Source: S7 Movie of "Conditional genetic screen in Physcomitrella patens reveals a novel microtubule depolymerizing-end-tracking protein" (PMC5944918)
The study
The authors isolate temperature-sensitive moss mutants with impaired growth, identify the gene affected in one of them (CLoG1, previously uncharacterised), and examine where its protein is found in living cells and what it may do there.

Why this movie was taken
It is one of several short, high-resolution confocal sequences of the cortical region of a subapical caulonemal cell, used to examine individual microtubules. The moss line has a wild-type background and stably expresses CLoG1 fused at its C-terminus to mEGFP (green; constitutive promoter, low-expressing line) and mCherry-alpha-tubulin (red; labels microtubules). Both channels are background-subtracted and contrast-normalised; the red channel is also sharpened and smoothed. Single merged panel, 17 frames, printed clock 0.0 to 20.8 s (about 1.3 s per frame). The printed scale bar is 1 µm (the caption says 5 µm), so the field is roughly 6 µm wide.

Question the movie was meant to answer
Where is CLoG1-mEGFP relative to individual microtubules, and how, if at all, does its distribution relate to changes in the microtubules over time?

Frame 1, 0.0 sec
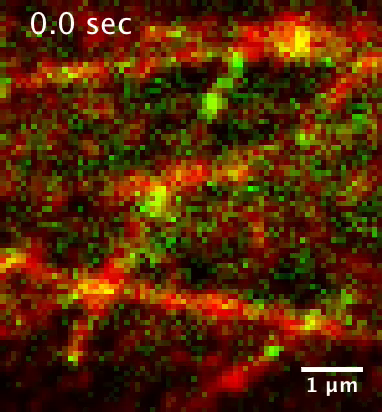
Beneath the plasma membrane of this subapical caulonemal cell, cortical microtubules form a sparse network of hollow tubulin polymers. Known from other work, each grows by adding GTP-tubulin at its plus end, then can switch abruptly to shrinkage (catastrophe) and back (rescue); cortical arrays help guide where plant cells deliver wall material. mCherry-tubulin reports the polymer and CLoG1-mEGFP the uncharacterised protein, so the movie can test whether CLoG1 sits along the lattice, follows ends, or marks places where microtubules are lost or formed.

At this moment, several microtubules, or thin bundles, cross or meet at angles. CLoG1 does not coat them evenly: it gathers in patches along them, at a junction, and at the tip of one short branch. Most striking, the tip of that branch, a patch just below the middle microtubule and a row of CLoG1 spots near the uppermost microtubule all lie on one straight line about 5.5 µm long, to within 0.05 µm. The simplest reading is a single oblique microtubule with CLoG1 near both ends, its tubulin clear in the branch and the link above the junction but very dim under the upper row. CLoG1 on a path where polymer has gone, or on membrane, remains possible. One frame reveals neither end polarity nor growth, and single-pixel speckle is probably noise.

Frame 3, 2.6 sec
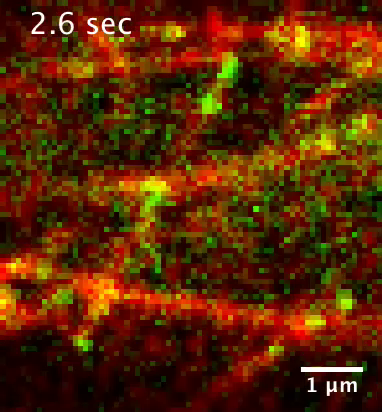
The short branch below the lower-left junction is depolymerising from its free end, and CLoG1 stays with that end as it retreats. The tip draws back toward the junction in both steps, about 0.3 µm in all (roughly 0.1 µm/s), while mCherry-tubulin along the branch fades. CLoG1 could be tracking the shrinking end or repeatedly binding lattice exposed there. The neighbouring junction does not move, so drift does not explain the retreat, though bending could still contribute.

The oblique link between this junction and the middle microtubule flickers: its tubulin dims at 1.3 s and is back by 2.6 s, when CLoG1 forms a thin string of spots along it. One dim frame in so faint a polymer is not evidence of loss, and the link fits the same microtubule as the branch.

At the other end of that line, the outermost CLoG1 spot moves about 0.2 µm inward while its neighbour stays put. A second, slower-shrinking end would do this; with so small a shift, bending is not excluded. The neighbour's stability shows that CLoG1 here is not diffusing freely.

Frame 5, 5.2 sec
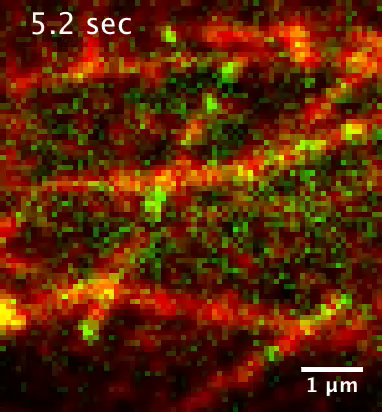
The short branch keeps shortening: its CLoG1-bearing tip retreats in both steps, about 0.2 µm in all, a steadiness that supports slow end loss rather than bending.

The branch tip still lies on one straight line with the patch beneath the middle microtubule and the two upper CLoG1 spots, and a small tubulin fragment now shows between the upper spots and the middle microtubule. This makes one dim, continuous microtubule likelier than a chain of unrelated membrane sites. CLoG1 thins between the two upper spots, so they look more discrete, but their spacing holds at about 0.65 µm; this end is barely shrinking at present. CLoG1 just below the middle microtubule condenses into a compact patch, while the oblique link stays faintly labelled by tubulin.

At lower right, tubulin and CLoG1 now bridge the space between an inner CLoG1 patch and a spot that was already lying farther out. Growth of about 0.5 µm within one or two frames would be fast, so a dim end segment becoming detectable is likelier: the outer spot probably already marked the end of this microtubule.

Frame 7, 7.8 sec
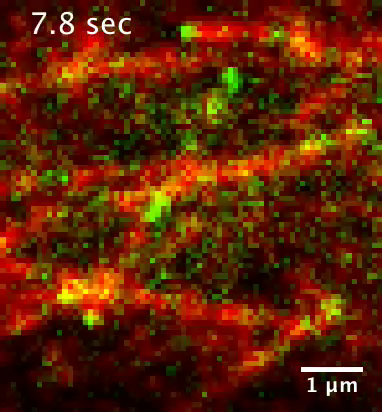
CLoG1 holds on to shrinking ends even where tubulin is hard to see. The short branch is almost consumed: at 6.5 s the tubulin linking its tip to the junction is nearly undetectable while CLoG1 persists as an isolated spot, and by 7.8 s that spot is about 0.15 µm closer, touching tubulin at the junction. CLoG1 therefore seems to stay on a dying end and follow it in, although polymer too dim to see could still connect them.

The isolated CLoG1 spot beside the uppermost microtubule, stationary until now, shifts about 0.3 µm toward it and caps its free end. Either a faint end has begun to shorten, carrying CLoG1, or tubulin has become detectable up to the spot.

At the upper end of the oblique microtubule, the two CLoG1 spots draw closer by about 0.1 µm. The tubulin fragment below them fades again, but this faint track comes and goes from frame to frame, so that does not argue against one continuous polymer.

The lower-right CLoG1 end also begins to pull back, by about 0.2 µm along its microtubule, and its CLoG1 patches are drawing together. This end is losing polymer slowly, not growing.

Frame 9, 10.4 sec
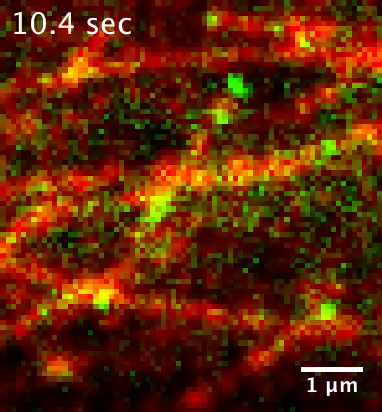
The shrinking end of the short branch has reached the lower-left junction, and its CLoG1 moves into the crossing rather than stopping there. The spot advances about 0.4 µm over both steps, close to its earlier 0.1 µm/s, and brightens as it meets CLoG1 already at the junction. Since the branch lines up with the oblique link above, the end is probably passing the crossing on the same microtubule; at the junction itself, merging with resident CLoG1 hides it.

Tubulin on that oblique microtubule shows unusually well at 9.1 s, from the junction past the bright CLoG1 patch and across the middle microtubule toward the two upper spots, then is patchy at 10.4 s. Its average brightness on the link has hardly changed, and 0.5 µm of growth in 1.3 s would be fast for a plant microtubule, so this is existing polymer becoming easier to see.

At the uppermost microtubule, the free end and its CLoG1 cap retreat in both steps, about 0.4 µm in all, favouring end shortening over the alternative I left open. At lower right, the CLoG1-marked end creeps back another 0.1 µm, now as one main bright spot with a weak inner trail.

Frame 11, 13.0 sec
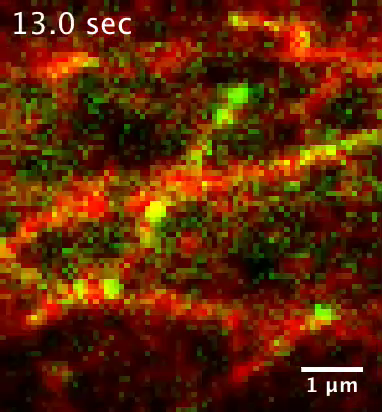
The CLoG1-bearing lower end now seems to be emerging on the far side of the lower-left junction. Its bright spot shifts a further 0.2 µm, to where the oblique link leaves the crossing, while a second CLoG1 patch on the same junction stays fixed, so drift is not the cause. Resident CLoG1 at the crossing makes the exact tip uncertain, but direction and pace continue those of the vanished branch. Tubulin above the junction is still present.

The upper end of this microtubule shrinks more slowly. Its outermost CLoG1 spot keeps closing on its neighbour, their spacing falling from 0.54 to 0.38 µm, and CLoG1 lines the path down to the middle microtubule. Both ends therefore appear to be losing polymer.

At the upper right, CLoG1 cap and polymer retreat in both steps, about 0.4 µm in all, continuing the earlier shortening.

The long microtubule crossing the top of the cortex becomes patchy at 13.0 s and looks broken beyond a short left stub. Losing almost 2 µm in 1.3 s would be far too fast for end shrinkage; dimming, defocus or severing must be considered. The lower-right CLoG1 end moves back by less than 0.1 µm.

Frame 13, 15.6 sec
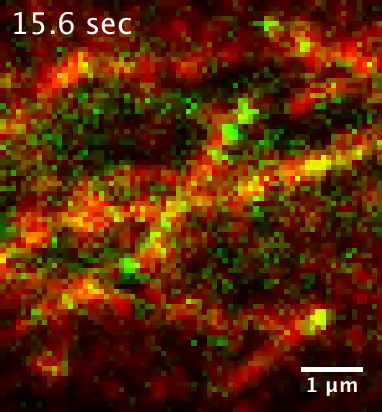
The oblique microtubule is now visible as one continuous thin filament just as its lower end leaves the junction. At 14.3 s tubulin and CLoG1 run together from the upper spots, across the middle microtubule and down to the lower-left crossing. By 15.6 s the link has parted from the crossing, leaving a dark gap, and a CLoG1 spot sits just beyond the tubulin's lower end. The end has moved about 0.45 µm in the two steps, faster than before, along the line of the vanished branch. The CLoG1 patch on this side of the junction has gone with it while the other patch remains. A single shrinking end passing through the crossing explains this better than fresh severing, though severing there cannot be excluded.

The two upper spots shift together by about 0.3 µm; the middle microtubule shifts the same way, so part of this is bending or drift.

The CLoG1-capped end at the upper right retreats in both steps, about 0.5 µm in all. Tubulin beneath the cap is now faint, so CLoG1 again outlasts polymer at a shrinking end.

Patchy tubulin lies along the whole path of the top microtubule, so its apparent loss was mainly dimming or defocus. The lower-right end creeps back slightly.

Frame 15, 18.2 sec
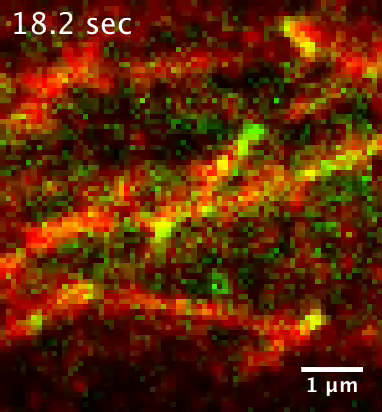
The oblique microtubule is now clearly shrinking from its lower end, and CLoG1 goes with that end. The CLoG1 spot left beyond the tubulin at 15.6 s gives way to a bright patch on the retreating tip, which backs toward the middle microtubule by about 0.5 µm and then 0.3 µm, sweeping into the CLoG1 patch that had sat there. Roughly 0.3 µm/s is about three times its earlier pace and close to plus-end shrinkage in Arabidopsis, about 0.31 µm/s (PMC5443160). The middle microtubule moves much less, so drift alone cannot explain it. CLoG1 may be carried with the end or bind afresh to lattice near it; this sampling cannot separate these.

The upper CLoG1 pair fuses into one bar and also shifts inward, though partly sideways, so bending contributes there. The upper-right capped end barely moves, then retreats about 0.2 µm, and its CLoG1 again overlaps tubulin.

By contrast, the lower microtubule shows continuous tubulin from the lower-left junction toward the lower right with little CLoG1 along it, much as at the start, so CLoG1 does not simply mirror tubulin abundance. At its lower-right meeting point, the CLoG1-marked end keeps creeping back, by about 0.1 µm.

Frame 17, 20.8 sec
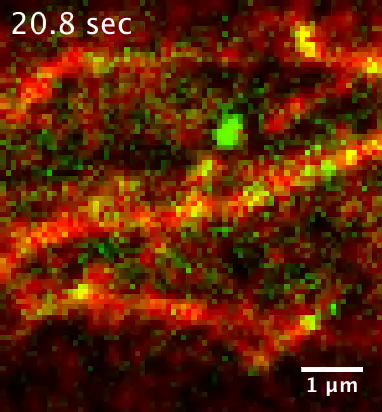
The oblique microtubule is now mostly gone, having lost polymer from both ends: the span between its end spots is about 1.3 µm, against 5.5 µm at the start. Its lower tip backs into the crossing with the middle microtubule by 19.5 s and can no longer be placed exactly. At the upper end, CLoG1 condenses into a compact, bright spot, which by 20.8 s is separated from detectable tubulin. The spot shifts almost 0.5 µm, mostly sideways, but a smaller CLoG1 patch on the remnant below it swings the same way and both still line up with the crossing. The spot is therefore probably still on a swinging remnant too dim to see, although release from the end is possible.

At the upper right, the retreating CLoG1 cap runs into a CLoG1 patch that had stayed fixed on the same microtubule, and the two become one elongated patch at its end. The lower-right CLoG1 end creeps back slightly; since 2.6 s it has retreated about 0.65 µm, or 0.04 µm/s.

CLoG1 thus marks ends shrinking at very different speeds as well as persistent lattice. That fits a depolymerisation-linked protein, although the movie cannot show whether CLoG1 drives loss, slows it or merely recognises it.

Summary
Cortical microtubules gain and lose tubulin at their ends. Here CLoG1 gathers as patches along polymer, at junctions and especially at free ends that are shrinking. The main event is the loss of one oblique microtubule from both ends. At 0 s its CLoG1 patches lie on a straight line 5.5 µm long, from the tip of a short branch below the lower-left junction to a pair of spots near the top microtubule. Its lower, CLoG1-bearing end retreated at about 0.1 µm/s, reached the junction around 9 s, and emerged beyond it. It then sped up to about 0.3 µm/s, and reached the middle microtubule by 19.5 s. Its upper end retreated more slowly, about 0.04 µm/s to 13 s, then apparently faster with some bending, and its two spots became one. By 20.8 s about 1.3 µm remained. From 5.2 s, a CLoG1-capped end at the upper right retreated about 2 µm, averaging 0.15 µm/s, until it met a fixed CLoG1 patch. The lower-right CLoG1 end crept back 0.65 µm after 2.6 s. The middle microtubule persisted with patchy CLoG1. Dim or out-of-focus polymer explains most abrupt tubulin appearances and losses.

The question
Largely answered for shrinkage. CLoG1 is patchy on microtubules and does not simply follow tubulin abundance. It stays with all four shrinking ends followed, and remains visible where their tubulin is nearly undetectable (6.5, 15.6 and 20.8 s). It also marks persistent lattice. No sustained growth is clear here, so growing ends are untested in this movie. In two companion sequences (Movies S8 and S9) growing ends carry little CLoG1, and it gathers at the end after shrinkage begins. The movie cannot show whether CLoG1 promotes shrinkage, restrains it or only recognises it.

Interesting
CLoG1 patches merge as ends retreat. The upper pair closes steadily from 0.78 µm at 0 s to 0.29 µm at 16.9 s, then forms one compact spot, the outer spot approaching the inner; the upper-right cap likewise runs into a fixed patch. A retreating end may sweep up bound protein: the upper pair's summed signal shows no clear rise. New binding is not excluded, because contrast is normalised. Confidence is high for merging, low for mechanism. Unnormalised intensities and bleaching the lattice ahead of the end would test it.

Both ends of one microtubule carry CLoG1 while shrinking at different speeds. In Arabidopsis, plus ends shrink at about 0.31 µm/s and minus ends at about 0.02 µm/s (PMC5443160), so the lower end is probably plus and the upper minus. CLoG1 may then recognise a disassembling end rather than one polarity. Confidence is moderate for two shrinking ends, low for polarity. Imaging with EB1 would establish it.

The lower end sped up only after clearing the junction. Contact with the crossing microtubule may have slowed it, but it was already slow before arriving, so this could be coincidence. Confidence is low. Comparing shrinkage before and after crossings, in wild type and the mutant, would test this.

